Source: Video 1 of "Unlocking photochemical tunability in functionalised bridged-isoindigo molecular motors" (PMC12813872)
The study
The authors make light-driven molecular motors with two rotors (bridged-isoindigo type), measure how substituents on the rotors affect them, and put one of them, motor 8, into artificial lipid membranes. There are no living cells.

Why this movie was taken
It examines giant unilamellar vesicles of the lipid POPC containing motor 8 (10 mol% if this is Video 1; Video 2 uses a saturating concentration) during irradiation under the microscope. Vesicles were swollen in 300 mM sucrose and diluted 30-fold in equimolar glucose. They were irradiated every second for about 30 min, in epifluorescence mode on a confocal microscope; the related figure gives 405 nm. Single greyscale fluorescence panel; the text available does not name the fluorescent label. The bright ring is the vesicle outline. The printed clock runs from 00:00 to 29:57, read as min:s. Many consecutive frames are duplicates. Scale bar 20 µm.

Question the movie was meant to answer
Does the vesicle or its membrane change in any way during irradiation, and if so, when and how?

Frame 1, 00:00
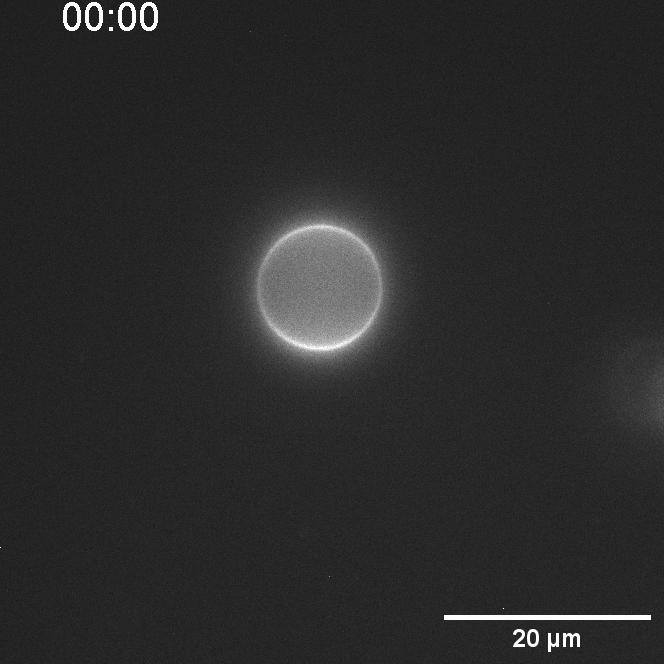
The system is a giant unilamellar vesicle, probably a single POPC bilayer about 4 nm thick, closed around a sucrose solution. POPC is fluid at room temperature, so its lipids diffuse laterally, while the membrane bends easily but resists stretching. Motor 8 should sit mostly among the hydrophobic lipid tails. Absorbed light isomerises its rotors about their double bonds, and thermal steps then let rotation continue. Equimolar glucose outside balances the sucrose osmotically, so the vesicle should hold its volume, while the denser sucrose makes it settle.

The experiment asks whether repeated motor isomerisation changes membrane area, tension, curvature or permeability. Illumination itself could also photo-oxidise lipids, so a change under light would not by itself prove motor action.

At the start, the vesicle is an intact sphere about 12 µm across, with a smooth, continuous membrane and no visible buds, tubes or undulations. This shape suggests little spare area beyond that needed to enclose its volume, so added area could show up as undulation or protrusion. The inner glow probably comes from out-of-focus membrane above and below, not necessarily from dye in the lumen. The ring is brighter at two opposite poles, possibly because polarised light favours oriented fluorophores; it does not establish lipid domains.

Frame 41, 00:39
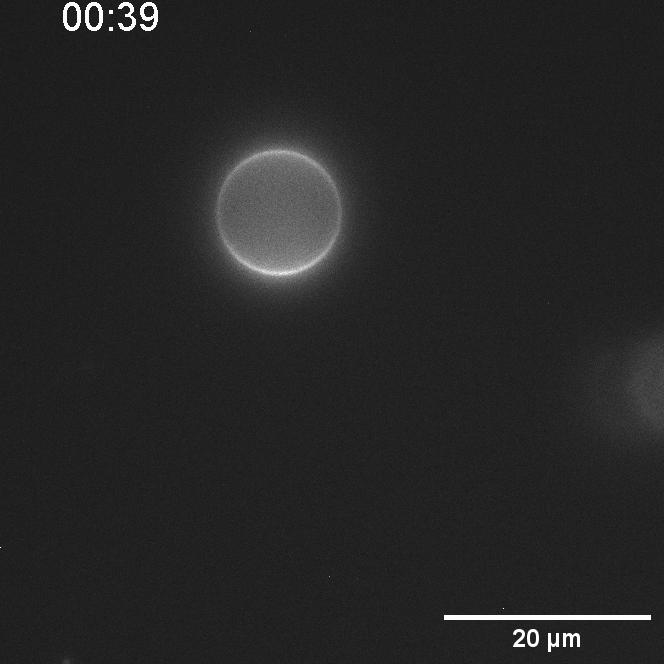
The bilayer flickers slightly in the first seconds of irradiation, then becomes quiet. At 00:03 and 00:06 its outline departs from its mean shape by about 40 nm, whereas from 00:09 to 00:39 it varies by only about 10 nm, close to the measurement limit. Such flicker is thermal bending of a membrane with a little spare area and low tension, so its loss suggests that this area was taken up and tension rose. One faint mark appears in the lumen at 00:12, which might be membrane folded inward, but it is too weak to identify. The diameter stays about 11.7 µm, with no buds or rupture.

The whole vesicle travels steadily in one direction, about 8 µm at roughly 0.2 µm/s. Thermal diffusion of a sphere this size would typically give only 2–3 µm, in no fixed direction, so slow flow in the chamber probably carries it. The blurred neighbour shifts much less, which argues against simple stage drift. Nothing here shows that the motors propel it.

Membrane fluorescence dims by about a fifth in step with this travel toward the field edge, so uneven illumination is a likelier cause than bleaching. The brighter poles keep their orientation as the vesicle moves, which favours an optical, polarisation-like cause over lipid domains free to drift in the fluid membrane.

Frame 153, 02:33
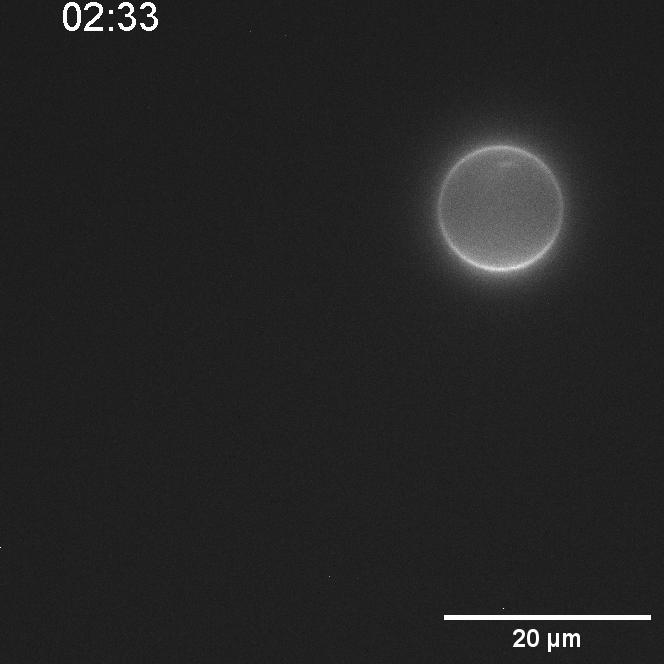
The vesicle shows its first clear internal membrane: a strand about 2 µm long projects inward from the lower rim at 00:45 and is gone by 00:48. From 01:33 to 01:45 a strand of about 2–3 µm lies at or near the upper rim, then only spots and short pieces show, until at 02:15 a strand of about 4–5 µm runs inward from the upper side. At 02:33 a piece of about 2 µm lies near the upper rim. Contact with the rim and quick changes of length suggest a flexible inward tubule swinging through focus, more than a loose lipid fragment. It could store extra area made by motor isomerisation or lipid photo-oxidation, or have been present out of focus from the start.

The bilayer otherwise holds its sphere. The diameter stays about 11.7 µm and the outline varies by only about 10 nm, so the membrane appears fairly taut outside the strand.

The vesicle keeps drifting at about 0.15 µm/s until 02:12, then shifts about 29 µm the opposite way by 02:33 as its neighbour leaves view, probably through stage recentring. The membrane signal recovers after that shift to its level at the start of this interval, so the dimming came almost entirely from uneven illumination rather than bleaching.

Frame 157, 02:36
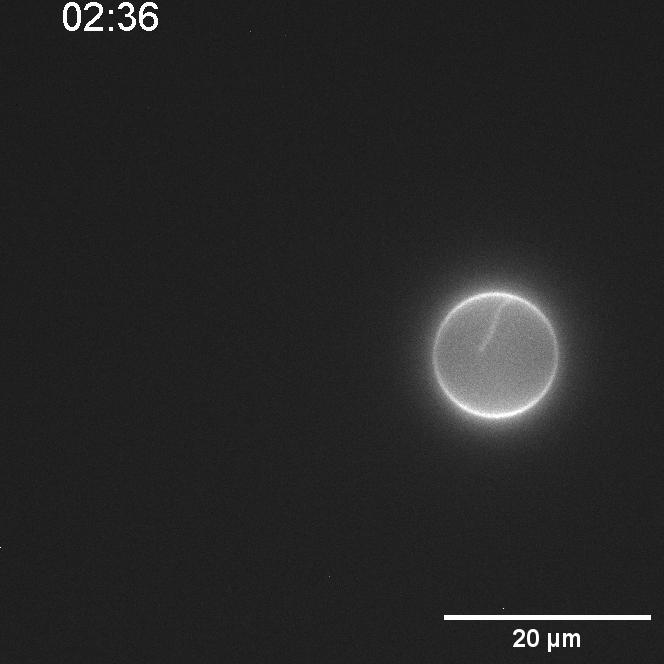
The vesicle now shows a thin membrane strand in its lumen, about 5.5 µm long, running from the upper rim to a free-looking end near the centre. It begins where the short bright structure lay at 02:33. This shape favours an inward tubule over a loose lipid fragment, though a true connection to the rim is not resolved.

Such a tubule can hold spare membrane while the vesicle stays a smooth 12 µm sphere. If its radius is about 0.1 µm, it needs under 1% of the vesicle's area, too little to alter the diameter visibly. An inward direction suggests the membrane favours bending toward the lumen, perhaps through leaflet imbalance or unequal sugars across it.

Three seconds is too short to prove growth: a flexible, pre-existing tubule could have swung into focus. Motor action or photo-oxidation therefore remains possible but unproven.

The vesicle also jumps 14 µm, probably more stage recentring, and its whole membrane brightens, again consistent with uneven illumination or focus.

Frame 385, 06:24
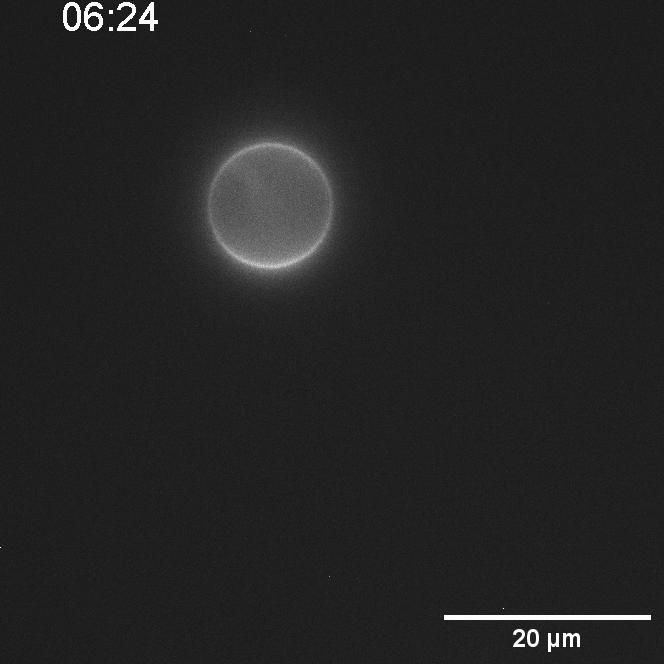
The vesicle's internal strand behaves as a flexible tubule rooted at the upper rim. It runs inward from there for up to 5.5 µm in most frames to 03:12, shrinks to a spot or short arc by 03:36, and is not seen from 03:42 to 04:15. It returns at 04:18 from nearly the same stretch of rim and reaches almost 6 µm by 04:27. After 04:33 it is often blurred, and from 05:45 to 06:24 it reappears beside the side rim, so its root has probably slid in the fluid bilayer or turned as the vesicle rolls. Its greatest length barely changes, so neither growth nor retraction is shown.

The bilayer remains a closed sphere about 11.7 µm across, without rupture or outward bud. Its thermal flicker rises, however, from about 10 nm to about 20 nm. This is too small to see by eye, but would follow if spare area is slowly accumulating and tension falling, whether from motor isomerisation, photo-oxidation or slight loss of water.

The vesicle drifts about 26 µm, slowing unevenly from roughly 0.17 to 0.08 µm/s, consistent with fading chamber flow. Its membrane dims with this travel, mainly through uneven illumination. The lower pole is now clearly brighter than the upper, whereas lipid diffusion should even out bleached dye within seconds to tens of seconds.

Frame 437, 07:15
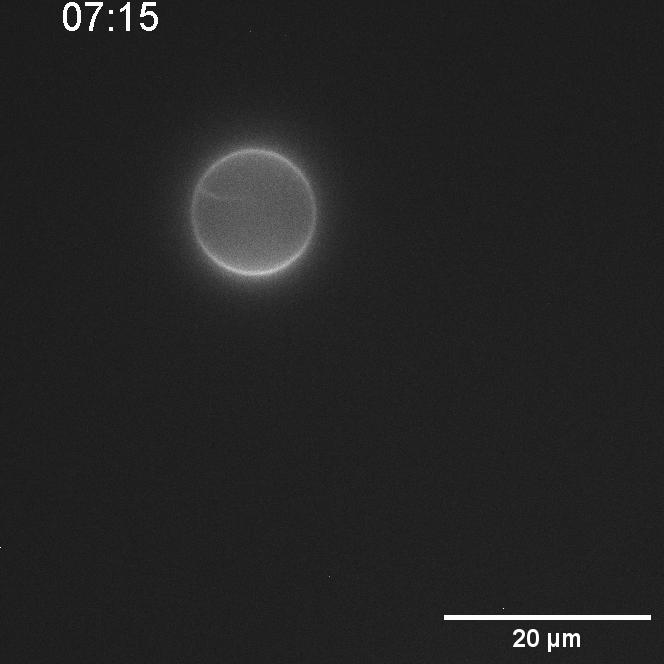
The vesicle still carries a flexible membrane strand in its lumen, and its attachment to the bilayer is now better supported. The strand is not visible from 06:33 to 06:51. It returns as a short piece at the upper rim at 06:54, lies beside the upper side rim at 07:00, arches for about 4 µm at 07:06, and by 07:15 runs inward from the rim, straighter but of similar length. This rapid bending fits a thin lipid tubule flexed by thermal motion and moving through focus. It is no longer than the 5.5 µm strand at 02:36, so continued growth is not evident.

The bilayer's own flicker has grown to about 30 nm, so its tension is probably low and still falling, although the vesicle looks round. Low tension also helps a tubule persist, since tension tends to draw its area back into the sphere, and so would a preferred inward curvature. Spare area is therefore probably still accumulating in the outer membrane.

The vesicle stays about 11.7 µm across. It wanders roughly 3 µm and then partly returns, so thermal diffusion could now account for its motion.

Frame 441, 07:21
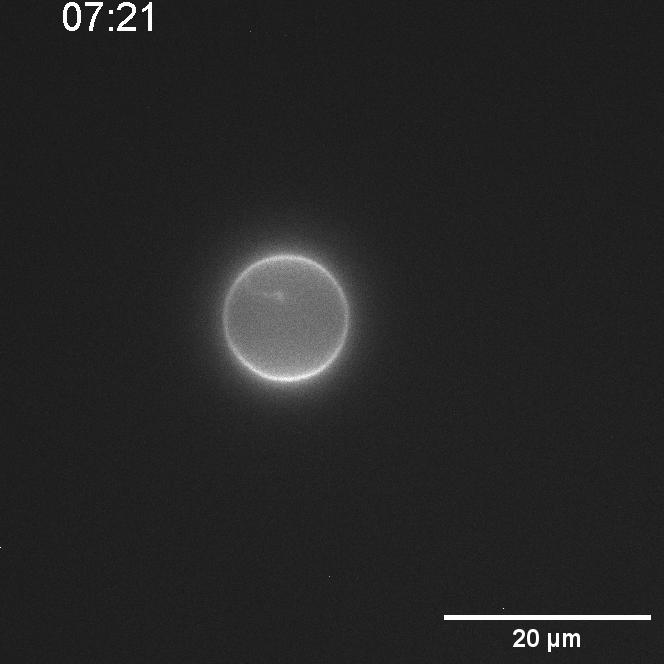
The vesicle's internal strand now behaves like a flexible tether fixed at one end. Its outer end stays beside the same upper side rim, while its inner end reaches near the vesicle's centre at 07:18, giving a bent length of about 5.5 µm, then lies roughly 3 µm away by 07:21. Thermal bending could produce this swing in 3 s, and the restricted outer end further supports a membrane tubule anchored to the bilayer rather than a loose fragment. Its root still is not sharply resolved.

The strand looks shorter at 07:21 and ends in a brighter, broader spot. The tip has probably curled or turned along the viewing direction, though a small terminal swelling is possible. Neither growth nor retraction is established.

The vesicle stays round and about 12 µm across. It jumps 10 µm by 07:18, then moves only about 0.5 µm, which suggests stage recentring. The whole membrane brightens with that jump, again consistent with uneven illumination.

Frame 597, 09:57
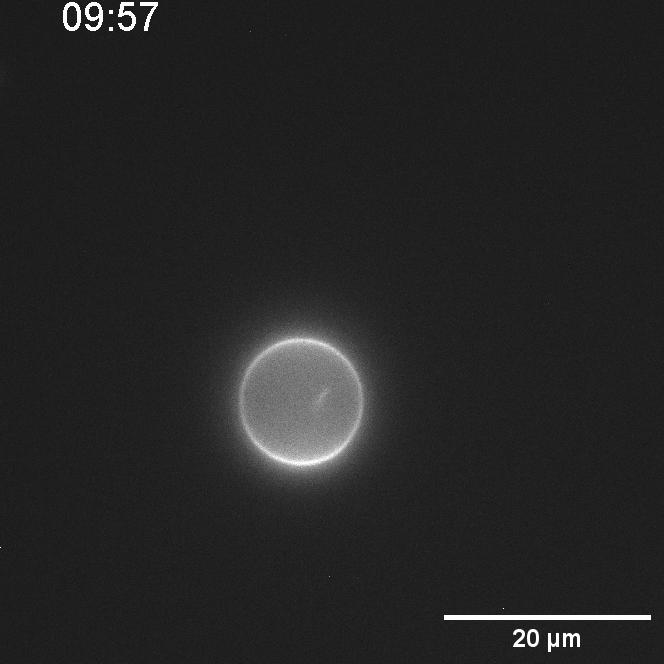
The bilayer now flickers enough to deform the vesicle. Its outline departs from its mean shape by about 40 nm, four times the level at 02:36, and single frames are up to 2.7% longer along one axis. The axis changes from frame to frame, as expected for thermal undulation of a low-tension membrane and not for a lasting shape change. The mean diameter stays about 11.7 µm. Spare area has therefore probably kept building up under light, or a little water has left.

The internal strand stays rooted at the bilayer but does not visibly lengthen. From 07:39 to 08:24 it repeatedly meets the upper rim, its root wandering over only about 3 µm, and it reaches almost 6 µm at 08:09. At 08:57 about 5 µm runs in from the opposite upper side. A root sliding in fluid POPC, or a rolling vesicle, explains this better than a detached strand. After 09:15 mostly spots and pieces of about 2 µm show, clear of the rim by 09:57; tilt or defocus could shorten it, so retraction is not shown.

The vesicle moves only 1–2 µm per half-minute at first, then about 5 µm in the last 27 s. That exceeds typical thermal diffusion, so chamber flow or stage movement probably contributes.

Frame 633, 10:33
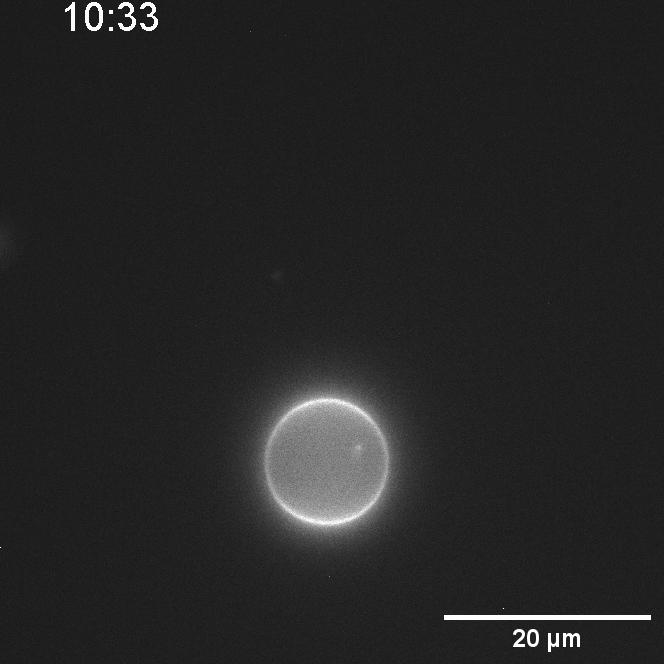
The vesicle's internal membrane structure keeps moving rapidly through the lumen, with no sign that irradiation is extending it. The 2 µm strand seen at 09:57 is a spot about 1 µm across near the centre by 10:03, is not visible from 10:09 to 10:21, and returns as a short piece at 10:27 and a dot about 2.5 µm from the rim at 10:33. A thin tubule turning toward the viewing axis and leaving focus would do this. A detached strand could also move so fast, and no attachment is visible in this interval, but the many earlier frames in which the strand met the rim favour the tubule. Disappearance is not evidence of retraction.

The bilayer's thermal flicker keeps rising, to about 45 nm, with brief elongations of about 2%, so tension remains low. The mean diameter stays about 11.7 µm, without rupture or budding.

The vesicle travels about 6 µm in one direction, speeding from roughly 0.1 to 0.28 µm/s and then slowing. This favours uneven chamber flow or stage movement over diffusion.

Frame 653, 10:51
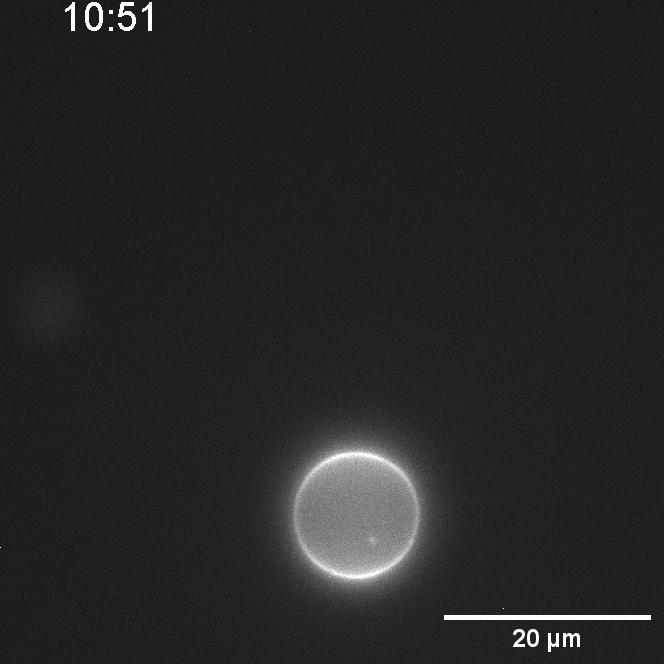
The vesicle's internal strand again looks like a long, flexible tubule joined to the bilayer. At 10:42 it runs almost continuously from the side rim to near the centre, about 6 µm, where only a dot and short pieces showed over the preceding 9 s. It blurs into a faint curve at 10:45, returns as a straight 3 µm piece near the lower side rim at 10:48, and is a dot in the lumen by 10:51. If this is one structure, a tubule bending and tilting through focus explains these changes better than repeated growth and retraction, although projected contact with the rim does not prove membrane continuity.

Its greatest visible length barely exceeds the 5.5 µm seen eight minutes earlier, so irradiation has not clearly extended it. The bilayer itself still flickers by about 45 nm around a mean diameter of 11.7 µm, so any area gained lately probably sits in these undulations.

The vesicle and its blurred neighbour both travel roughly 6–8 µm in similar directions, suggesting shared flow or stage movement rather than motor propulsion.

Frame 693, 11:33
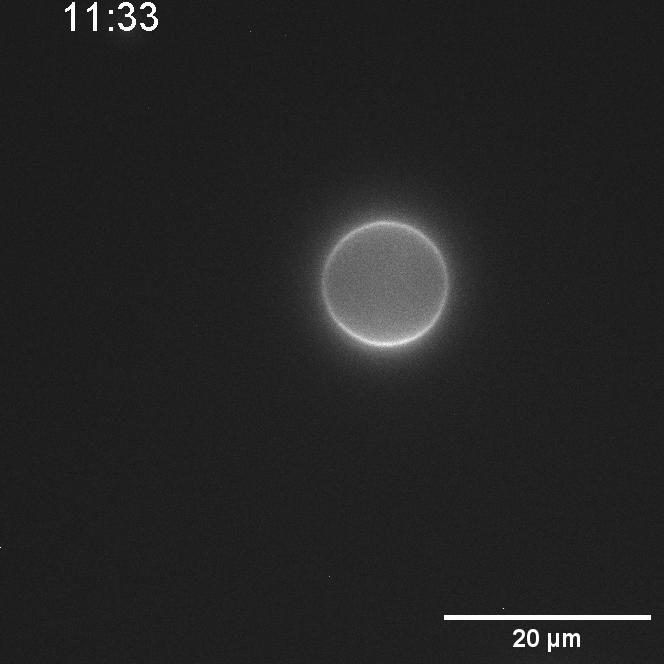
The vesicle's internal strand again behaves like a flexible tubule with its outer end at the bilayer. A dot in the lumen at 11:00 becomes a short curved piece by 11:06, then lies against the lower side rim at 11:12. From nearly the same rim region it points inward for about 3 µm at 11:18 and runs about 6.5 µm past the centre by 11:24. A tubule swinging into the focal plane explains this better than doubling in 6 s, especially as about 6 µm was visible at 10:42. At 11:27 it meets the rim a few micrometres further round, so its root is mobile in the fluid membrane. By 11:33 it is not seen, so neither growth nor retraction is shown.

Meanwhile the bilayer's thermal flicker has risen to about 50 nm, five times its level at 02:36, around an unchanged mean diameter of 11.7 µm. Spare area is evidently still accumulating in the outer membrane despite the tubule.

Before 11:24 the vesicle and its blurred neighbour move in clearly different directions. This weakens my earlier shared-movement reading, though flow varying with height remains possible. The 29 µm jump by 11:33 is probably stage recentring, and the dimmer membrane afterwards again suggests uneven illumination.

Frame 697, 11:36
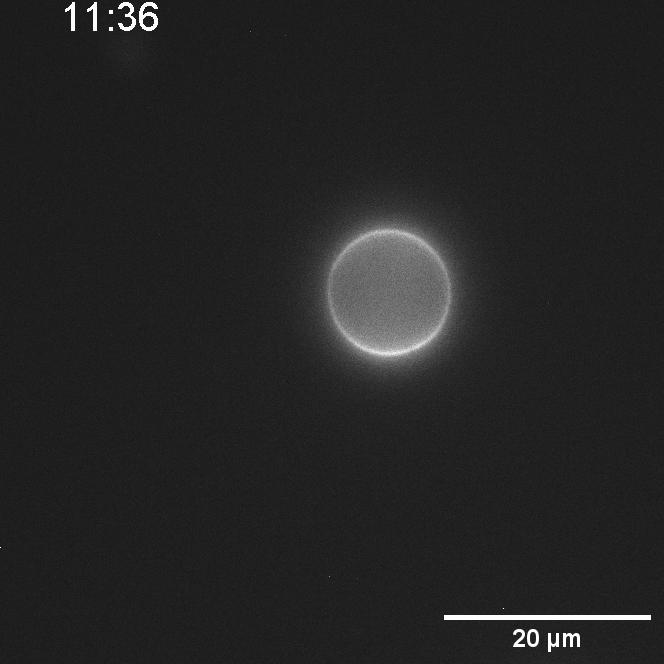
The low-tension bilayer shows one of its thermal undulations: by 11:36 the vesicle is about 2% longer from pole to pole than across, roughly 0.3 µm, whereas it was nearly circular at 11:33. The difference is well above the measurement error, and comparable elongations in other directions have appeared repeatedly since about 07:30, so blur along the direction of travel is a weaker explanation. It is a fluctuation of a membrane with spare area, not a lasting deformation driven by the motors, and there is no budding or rupture.

The lumen still shows no strand. If the tubule at 11:27 still exists, it probably lies outside focus or flat against the rim. Reabsorption into the sphere would also make it vanish, but would add too little area to enlarge the vesicle visibly.

The vesicle moves about 1 µm, mostly toward its brighter pole, and the very faint neighbour seems to shift the same way. This fits residual flow or stage settling after the recentring. Membrane brightness barely changes, so no rapid bleaching is evident.

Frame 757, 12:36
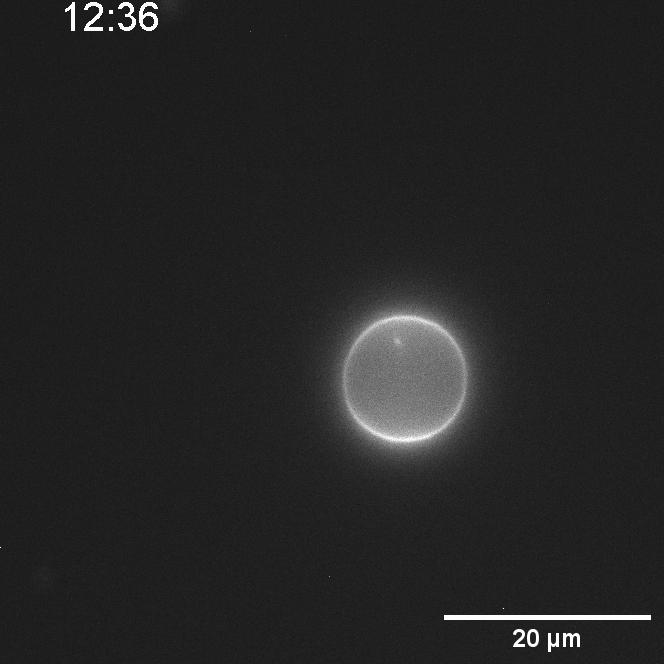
The vesicle's internal strand was not lost to the sphere: within 9 s it is back, about 6 µm long, bowing from the upper rim toward the neighbouring side rim at 11:45. That makes reabsorption, which I raised at 11:36, unlikely, since moving in and out of focus explains the gap more simply than rapid regrowth. At 11:48 it runs more than 6 µm inward from the side rim. It then shows as a faint dot at 11:57, blurred pieces at 12:06 and 12:15, a bent strand of about 4 µm at 12:27, and a dot roughly 2 µm inside the upper rim at 12:36. A flexible tubule tilting and bending thermally would do this. Its length stays within the earlier range, so irradiation has not visibly extended it.

The outer bilayer, by contrast, keeps loosening. Its flicker reaches about 60 nm, with passing elongations of up to 2.8% in changing directions, around a steady mean diameter of 11.7 µm. The elongation at 11:36 was one of these. Spare area therefore still builds up as undulation, not as a larger sphere.

The vesicle drifts about 8 µm one way, slowing from roughly 0.2 to 0.1 µm/s, consistent with flow fading after the recentring.

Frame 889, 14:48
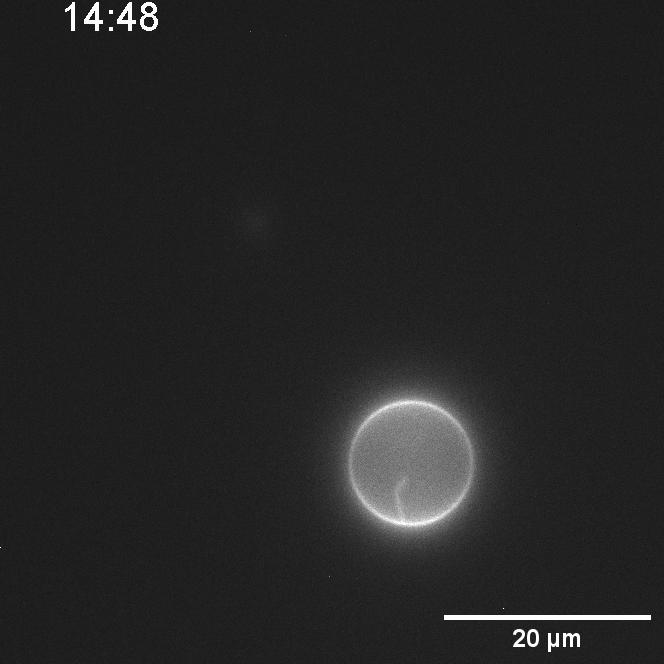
The vesicle undergoes its clearest change so far: its outer membrane abruptly stops undulating as a second internal strand appears. Until 14:18 the bilayer flickers more than ever, by about 70 nm on average, and is up to 3.5% longer along one axis at 14:18. By 14:24 this has dropped to about 10 nm and it stays there, while the rim remains equally sharp, so defocus does not explain it. Spare area has evidently left the undulations and tension has risen.

Only one strand shows through 14:21, rooted at the upper rim around 12:51–13:00 and meeting the side rim at 13:21. A faint patch lies at the lower rim at 14:24. At 14:27 a strand of about 6 µm runs inward from the upper rim while the patch brightens; both remain until 14:36, and by 14:48 a bent 4.3 µm strand projects from the lower rim. The simplest reading is that accumulated area was drawn into a second inward tubule within seconds, much as a loose membrane with a preferred inward curvature would do. Its emergence is not resolved, and an older tubule entering focus would not by itself explain the loss of flicker.

The diameter remains about 11.7 µm. From 14:03 the vesicle moves at about 0.2 µm/s, its neighbour moving the same way but later faster, consistent with chamber flow that varies with height.

